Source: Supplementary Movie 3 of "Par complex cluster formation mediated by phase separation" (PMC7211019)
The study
The authors ask how the cell polarity proteins Par3, Par6 and aPKC become locally concentrated in cells. They use fly neuroblasts, purified proteins, and mammalian proteins expressed in cultured COS7 cells.

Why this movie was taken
It is a photobleaching (FRAP) experiment in a living COS7 cell expressing GFP-tagged Par6β together with HA-tagged Par3N, a Par3 fragment containing the N-terminal domain and the three PDZ domains. Green is GFP-Par6β; HA-Par3N has no fluorescent tag and is not seen. GFP was bleached with a 488 nm laser on a confocal microscope; puncta about 1 µm across were chosen for this assay. Single panel, one colour. The printed clock runs from 00:00:00 to 00:01:10, read here as hours:minutes:seconds (about 70 s, 81 frames, a little under 1 s apart). Which spot is bleached, and at which clock time, is not stated. No scale bar is visible.

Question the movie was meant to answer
What happens over time to the GFP-Par6β signal at a bleached spot, compared with unbleached parts of the cell?

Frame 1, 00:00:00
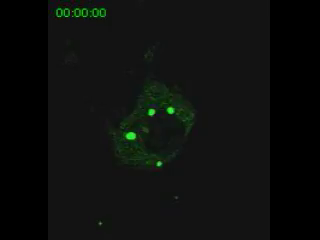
This COS7 cell has sorted GFP-Par6β into two pools: a few very concentrated puncta and a thin, dilute cytoplasmic pool. Par6 is an adaptor that normally joins aPKC to Par3 at polarised cortex. In other work, Par3's N-terminal domain self-associates into oligomers, while its PDZ domains can bind Par6. HA-Par3N carries both activities, so it probably supplies a multivalent scaffold that gathers Par6β, although it is untagged with fluorophore and its presence in the puncta cannot be seen here.

Four bright, compact, rounded puncta lie in the cytoplasm around a large dark region, most likely the nucleus, from which Par6β is largely excluded. The puncta differ in size, the largest being slightly elongated. Their rounded outlines would suit liquid-like condensates, but solid aggregates or clustered vesicles can also look round, so shape alone cannot decide.

Photobleaching tests this. It destroys GFP fluorescence without removing the protein, so any recovery would require unbleached Par6β to move in, from the cytoplasm or from elsewhere within a partly bleached punctum. Rapid recovery would mean mobile, exchanging molecules; lasting darkness would mean a locked assembly. All four puncta are still bright, with no evident bleached spot, so this frame serves as the baseline.

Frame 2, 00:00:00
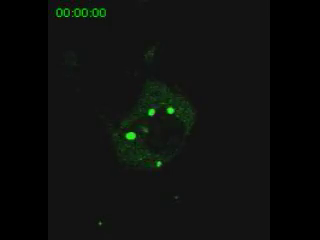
The cell's Par6β distribution has not visibly changed: all four puncta keep their positions, sizes and brightness against the dilute cytoplasmic pool, and none has been bleached yet. The slight change in outline of the smallest punctum and in cytoplasmic texture is no larger than image noise.

The clock still reads 00:00:00, so under a second has probably passed, and this steadiness shows only that the puncta are not visibly growing, fusing or dispersing on that timescale. It does not show that their molecules are fixed in place. Par6β could be leaving and entering each punctum at equal rates, and total fluorescence would look the same, which is the ambiguity bleaching is meant to resolve. A steady signal before the bleach also means that a sudden, local loss in one punctum could be credited to the laser, with the other three serving as internal controls.

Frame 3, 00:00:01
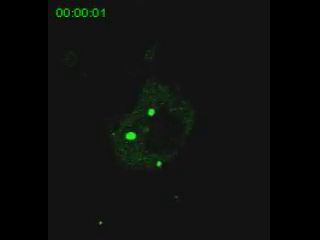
The laser has now switched off the GFP on Par6β in one punctum, the right-hand member of the pair beside the nucleus. It drops from full brightness to about the cytoplasmic level within roughly a second, while the other three puncta keep their brightness and shape. So abrupt and selective a loss fits bleaching far better than dissolution or drift out of focus. The Par6β, and presumably its HA-Par3N scaffold, should still be there, only dark.

The cytoplasm around this punctum also looks dimmer than before. Dilute Par6β probably diffuses fast enough to pass through the beam during the bleach and carry darkened molecules away, though laser spread could contribute.

Because essentially the whole punctum was bleached, internal mixing alone cannot restore its signal. Recovery would need bright Par6β to enter from the cytoplasm and bind, most simply in exchange for dark molecules. No recovery is evident yet, so this sets the starting point.

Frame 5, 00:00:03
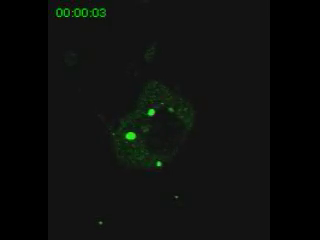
The bleached punctum has begun to regain fluorescent Par6β: within about two seconds, a faint spot reappears at its old site beside the nucleus, first barely above the cytoplasm, then more distinct, though still far dimmer than its unbleached neighbours. Because nearly the whole punctum was darkened, the simplest explanation is that bright Par6β is arriving from the cytoplasm and binding there. Its return to the same place suggests that the scaffold, presumably HA-Par3N, survived the bleach and still has sites that Par6β can occupy, probably as darkened molecules leave.

The dimmed cytoplasm around it is also filling in, as expected if dilute Par6β diffuses freely and replenishes the local supply. The punctum lags behind its own starting brightness, perhaps because it must accumulate many molecules through binding and exchange. Some bleached GFP returning spontaneously from a reversible dark state could contribute to this earliest gain, so continued recovery will be the stronger evidence. The three other puncta remain steady.

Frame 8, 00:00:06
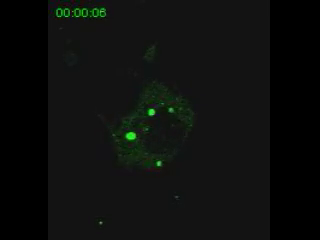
Fluorescent Par6β keeps accumulating in the bleached punctum, which over these three seconds goes from a faint smudge to a distinct, compact, rounded spot, still well below the brightness of its unbleached neighbours. No bright punctum moves in or fuses with it, so the refilling is most simply explained by individual molecules arriving from the dilute pool. The sustained gain strengthens the case for exchange over spontaneous GFP reactivation, though reactivation can also take seconds and could still contribute.

The pace offers a clue to the binding. If most Par6β sites are already occupied, bright molecules can enter only as dark ones let go, so at least some Par6β probably stays bound for only seconds. Slow supply from a thin cytoplasmic pool could also limit the rate. The other three puncta stay steady; any bright Par6β they lose to the cytoplasm is too little, or too well replaced, to see.

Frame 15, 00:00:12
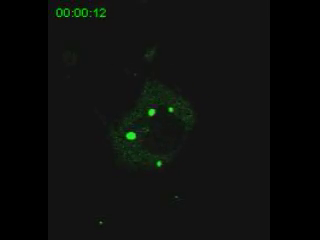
The bleached punctum is still exchanging its Par6β: about eleven seconds after the bleach it has brightened further, in small steps, and now approaches its smallest unbleached neighbour, though it remains dimmer than the two large puncta. A gain sustained this long makes arrival of bright molecules much more likely than GFP reactivation as the main source. It also means that a substantial share of the punctum's Par6β is mobile, which argues against a locked aggregate for this component. Whether HA-Par3N turns over too, or stays as a slower scaffold beneath exchanging Par6β, cannot be seen.

The spot refills as a compact body, with no lasting bright rim around a dark centre. Incoming Par6β therefore probably spreads inside faster than it enters, although a punctum about 1 µm across is too small here to be sure. The other puncta look steady, but near-saturated signal in the largest could hide a small loss.

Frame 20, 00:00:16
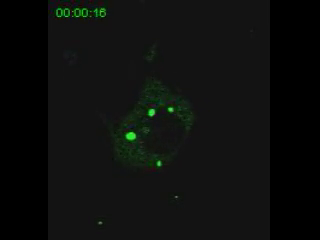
The bleached punctum is still taking in fluorescent Par6β, but the gain is now small: over these four seconds it brightens only slightly, ending about level with the smallest unbleached punctum and still below its larger neighbour. Most of the visible return came in the first ten seconds or so after the bleach. That slowing is what exchange predicts. As bright molecules replace dark ones, a growing share of the Par6β leaving the punctum is itself fluorescent, so net gain shrinks even if molecules come and go at an unchanged rate.

It is too early to call this a plateau. A slower-exchanging fraction, perhaps Par6β held by several contacts within the HA-Par3N network, could still be refilling, and a permanently dark remainder would point to an immobile fraction. The fair target is the punctum's own brightness before bleaching, since the neighbours differ in size. Those three puncta and the dilute cytoplasmic pool show no change beyond flicker.

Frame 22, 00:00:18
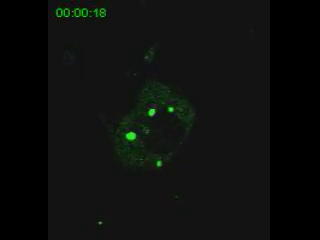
The bleached punctum shows no clear further gain in fluorescent Par6β over these two seconds: it stays a compact, rounded spot about as bright as the smallest unbleached punctum, and its slight change in outline is within flicker. The fast phase of recovery therefore seems to be over. Par6β is probably still entering and leaving, but with much of the dark pool already replaced, each swap changes the signal less. Two seconds is too short to separate a true plateau from slow continued refilling.

The punctum and its larger neighbour beside the nucleus also keep their separate positions and sizes. Par6β can thus turn over while the body that holds it stays put, as expected if molecules exchange through the cytoplasm within a longer-lived scaffold, presumably HA-Par3N. The other puncta and the dilute pool are steady.

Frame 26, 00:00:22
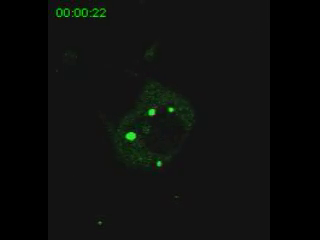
The bleached punctum has settled into a state where any further exchange of Par6β barely shows. Over these four seconds it stays a compact spot about as bright as the smallest unbleached punctum, holding near 52% of its own starting signal, and its frame-to-frame changes are no larger than flicker in the others. A plateau is possible, although a slow fraction refilling over tens of seconds could still be hidden.

The three unbleached puncta also hold their brightness, so imaging is not visibly bleaching the cell and is unlikely to be masking a continued rise. Their steadiness does not mean that the bleach cost the cell little. This punctum had matched its larger neighbour beside the nucleus and held roughly a fifth of the signal in puncta, and the dilute pool has stayed about 16% below its pre-bleach level since the laser fired. The Par6β pool that refills the punctum is therefore itself partly dark. Puncta that trade with this pool should dim a little too, but near-saturated signal in the two large ones could hide that. No puncta move, fuse or split.

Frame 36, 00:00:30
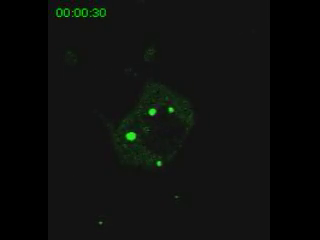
The bleached punctum gains very little fluorescent Par6β over these eight seconds, from about 52% to about 55% of its starting signal, a rise barely above the scatter. It stays a compact spot, by now holding about as much signal as the smallest unbleached punctum. The fast phase is over, but so small a drift cannot tell a plateau from a pool that refills over tens of seconds.

The missing signal is larger than the bleach alone would explain. The laser destroyed some of the cell's GFP, so even fully mobile Par6β would settle below its starting brightness; the dilute pool, however, stands about 16% below its own start, while the punctum is still some 45% below. If displayed brightness is a fair guide, part of the punctum's Par6β is therefore still dark because it exchanges slowly or not at all, perhaps held by several contacts in the HA-Par3N network.

The other puncta keep their places and brightness, with only flicker in their outlines, consistent with continuing but balanced exchange.

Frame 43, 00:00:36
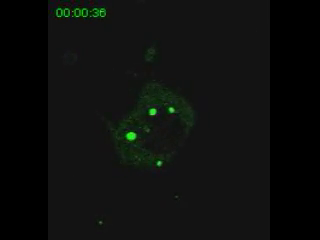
The bleached punctum is still taking in a little fluorescent Par6β: over these six seconds its total signal rises from about 54-57% to about 60% of the starting level. The centre of the spot hardly brightens; the gain comes mainly from the spot growing slightly broader, which its neighbours do not do. Some Par6β sites therefore probably refill over tens of seconds, well after the fast phase ended.

The four puncta also keep their distinct sizes, although at least one of them trades Par6β with the cytoplasm. In simple liquid droplets, small drops can lose material to larger ones, but at this scale that could take far longer than half a minute. A slower HA-Par3N scaffold could also hold each punctum's size while Par6β passes through. Par3N need not be locked, though: in a companion recording of another COS7 cell, a bleached GFP-Par3N punctum also refilled, over tens of seconds. Steady size alone does not argue against a liquid-like state.

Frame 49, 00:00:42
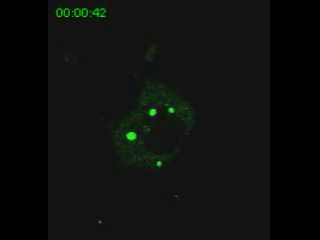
The bleached punctum's slow refilling with Par6β has nearly stopped: over these six seconds it holds at about 60-62% of its starting signal, with only flicker in its outline. It now carries slightly more signal than the smallest unbleached punctum but only about 60% of the larger neighbour it once matched. What remains dark is partly GFP that the laser destroyed across the shared pool, and partly, it seems, Par6β that exchanges much more slowly or not at all.

No new punctum forms either. A faint patch of Par6β at the nuclear edge flickers in shape but neither brightens nor rounds up into a compact body, so it could be a weak, out-of-focus cluster or Par6β on a membrane. If the puncta are condensates, a dilute pool in balance with them would sit near the saturation concentration, where new ones would rarely nucleate. That is a guess: a fixed number of scaffold assemblies would look just as stable over this short a time.

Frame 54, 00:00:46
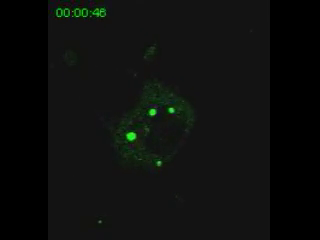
The cell's Par6β shows no clear change over these four seconds. The bleached punctum stays between about 62% and 66% of its starting signal, differences no larger than its own flicker, and the smallest punctum and the dilute cytoplasmic pool look slightly fainter at the end, but also by no more than flicker. Exchange between the puncta and the cytoplasm is therefore probably close to balanced.

The puncta also barely move, even though Par6β travelled through the cytoplasm and began to refill one of them within seconds. Single proteins can slip through the cytoskeletal mesh, whereas in other cells bodies about 1 µm across are often caged by filaments and organelles. Such caging, or attachment to a membrane, could hold these puncta in place and keep the two beside the nucleus from meeting. The absence of fusion therefore says little about whether they are liquid. In a companion, much longer recording, Par3N/Par6β puncta in a COS7 cell do touch and merge until a few large rounded ones remain, so such puncta can fuse when they meet.

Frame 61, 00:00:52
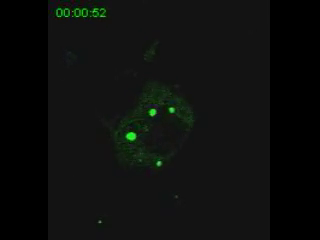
The cell's Par6β again shows no lasting change over these six seconds. The bleached punctum holds at about 60-65% of its starting signal, where it has stayed since about 40 s, and the other three puncta hold their places and sizes. The smallest punctum and the dilute pool, slightly fainter in the last interval, are back at their usual level, so that dip was flicker rather than loss of Par6β.

The dark region beside the puncta has also stayed nearly empty of Par6β throughout, including while the bleached punctum refilled next to it. If it is the nucleus, it was not a visible source of the incoming molecules, which leaves the cytoplasm, resupplied by the other puncta, as the likely supply. GFP-Par6β is roughly 65 kDa, and larger when bound to partners such as aPKC, so slow passage through nuclear pores could explain the exclusion, although active export is also possible.

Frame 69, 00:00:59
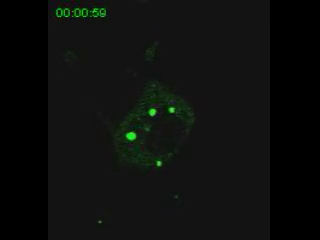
The cell's Par6β remains near an apparent steady state, with no lasting change over these seven seconds. The bleached punctum has now stayed at about 60-65% of its starting signal for close to twenty seconds, and its three neighbours hold their places and sizes. The faint patch at the nuclear edge looks a little more compact at the end, but it has wavered this much before, so it is not evidence of a new punctum.

This long stability may partly reflect the fragment used. In other work, aPKC phosphorylates Par3 at a site beyond its PDZ domains, weakening their association (PMC4998004) and helping Par complexes remodel. HA-Par3N should lack that site, so these puncta probably escape that brake, even if the cell's own aPKC enters with Par6β. At a real polarised cortex, exchange like that seen here could let Par6 turn over within a lasting cluster while regulators control the scaffold, but this movie does not test that.

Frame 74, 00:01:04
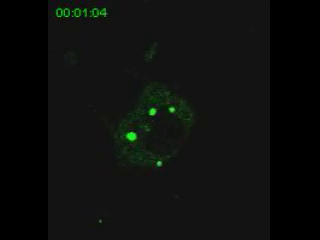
The cell's Par6β holds its apparent steady state, with no lasting change over these five seconds. The bleached punctum stays near 63% of its starting signal, about where it has been since roughly 40 s, and the other three keep their places and sizes. The faint patch at the nuclear edge, which had looked more compact, has loosened into weak specks again without leaving its site. That weakens the idea of a growing punctum and fits a fixed structure, perhaps a perinuclear membrane weakly holding Par6β.

Once bright and dark Par6β are mixed, a level signal no longer reports exchange: a punctum that kept trading molecules and one that had stopped would look the same. Continued turnover is therefore inferred from the early refilling, and bleaching the same punctum again would test it. A second recovery at the same pace would show that its Par6β is still mobile, whereas a slower one would suggest that the HA-Par3N network had stiffened.

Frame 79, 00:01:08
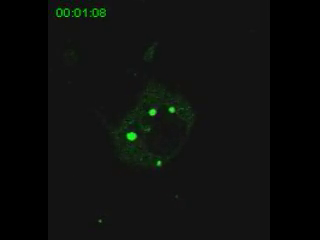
The cell's Par6β shows no lasting change in its puncta over these four seconds. The bleached punctum stays near 65% of its starting signal, and small differences in outline among the four puncta are within flicker. The faint patch at the nuclear edge keeps changing shape at the same site; it looks slightly brighter than in mid-recording, but no brighter than at the very start, so it is not clearly gaining Par6β.

Taken with the early refilling, this stability shows that the cell can keep Par6β locally concentrated without locking most of its molecules in place, at least in the punctum tested. Its Par6β level probably reflects a balance between capture from the cytoplasm and release back to it, so a change in binding strength could load or empty much of it within tens of seconds. The movie cannot show that HA-Par3N does the capturing; that would need a comparison with cells expressing GFP-Par6β alone, or with Par3N unable to oligomerise or bind Par6β.

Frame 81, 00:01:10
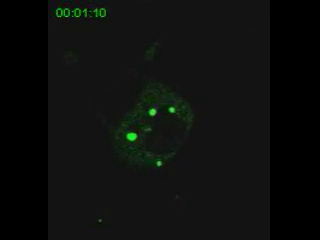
The cell ends the recording with its Par6β at the same apparent steady state: over these last two seconds the four puncta and the dilute pool change by no more than flicker. The bleached punctum ends at about 65% of its starting signal. The faint patch at the nuclear edge again shifts shape without leaving its site.

The bleached punctum thus lost nearly all its signal in about a second, regained half of what it would recover within about seven, reached just over half its starting signal by about 16 s, then crept up by another tenth or so until about 40-45 s. At least in this punctum, a large share of Par6β exchanges quickly while the body persists; some exchanges more slowly or not at all. The three unbleached puncta were not tested, and larger ones might exchange more slowly. Fast turnover fits a liquid-like condensate, but Par6β reversibly binding a solid HA-Par3N scaffold could recover similarly. Bleaching half of a large punctum, or a fluorescent Par3N in this same cell, would help separate these.

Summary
This COS7 cell holds GFP-Par6β in four compact puncta and a dilute cytoplasmic pool. HA-Par3N, which can oligomerise and bind Par6, is probably the unseen scaffold. At about 1 s the laser darkened one punctum beside the nucleus to cytoplasmic level, and the nearest cytoplasm to about half. A faint spot returned at the same site by 3 s and was distinct by 6 s. It regained about 40% of its starting signal by 11-12 s and just over half by 16 s; half of the eventual recovery took about 7 s. No punctum fused with it, so bright Par6β most likely arrived from the cytoplasm and replaced darkened molecules on a surviving body.

After 16 s the signal crept up by only another tenth or so, to about 60-65% by 40-45 s, and then stayed nearly level to 70 s. The punctum ends at about 60% of the nearest neighbour it had matched before the bleach. The dilute pool lost about 16% at the bleach and never regained it: cytoplasm near the spot refilled as distant cytoplasm dimmed. The unbleached puncta stayed bright and never fused. Par6β can therefore stay concentrated in a lasting body while many of its molecules turn over within seconds.

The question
The bleached punctum's GFP-Par6β signal falls abruptly, returns quickly over about fifteen seconds, rises slowly to about 40-45 s, and levels at roughly 65% of its start. Unbleached puncta show no comparable drop and recovery. The movie clearly shows rapid but incomplete recovery in one punctum: compare 0 s (before), 1 s (bleached), 3-16 s (fast recovery), 16-45 s (slow rise) and 45-70 s (nearly level). It only partly answers how much Par6β is mobile. The bleach destroyed some of the shared GFP, which would cap recovery near 80-85%, so the remaining gap suggests slowly exchanging or immobile Par6β; but these are displayed intensities, and the brightest puncta look near saturated. It does not show HA-Par3N's mobility or prove a liquid state. In companion movies of other COS7 cells, a bleached GFP-Par3N punctum recovers to about 80% with a half-time of about 15 s, and Par3N/Par6β puncta merge when they touch, so neither a frozen scaffold nor an inability to fuse is expected here.

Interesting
First, recovery may have two phases, fast then slow. The late gain shows more as a broadening of the spot than as a brighter centre, and two phases fit only somewhat better than one. Some Par6β might be held by several contacts, or bright molecules might reach the last sites slowly. I have moderate confidence in the slow rise, but little in its cause. Unsaturated intensity curves from many puncta, with varied Par6β levels and bleached areas, would test this.

Second, a faint patch of Par6β at the nuclear edge changes shape but stays at its site without becoming a bright punctum. It could be a perinuclear membrane weakly binding Par6β, or an out-of-focus cluster. My confidence is low. Z-stacks with ER, Golgi and centrosome markers would help.

Third, the two puncta beside the nucleus keep their spacing and do not fuse, although Par6β exchanges in at least one. They may be caged or tethered, or may simply not meet in so short a time. I am confident they stay apart over 70 s, but only guessing why. Tracking them after depolymerising actin or microtubules would test caging, and bringing two into contact would test fusion.

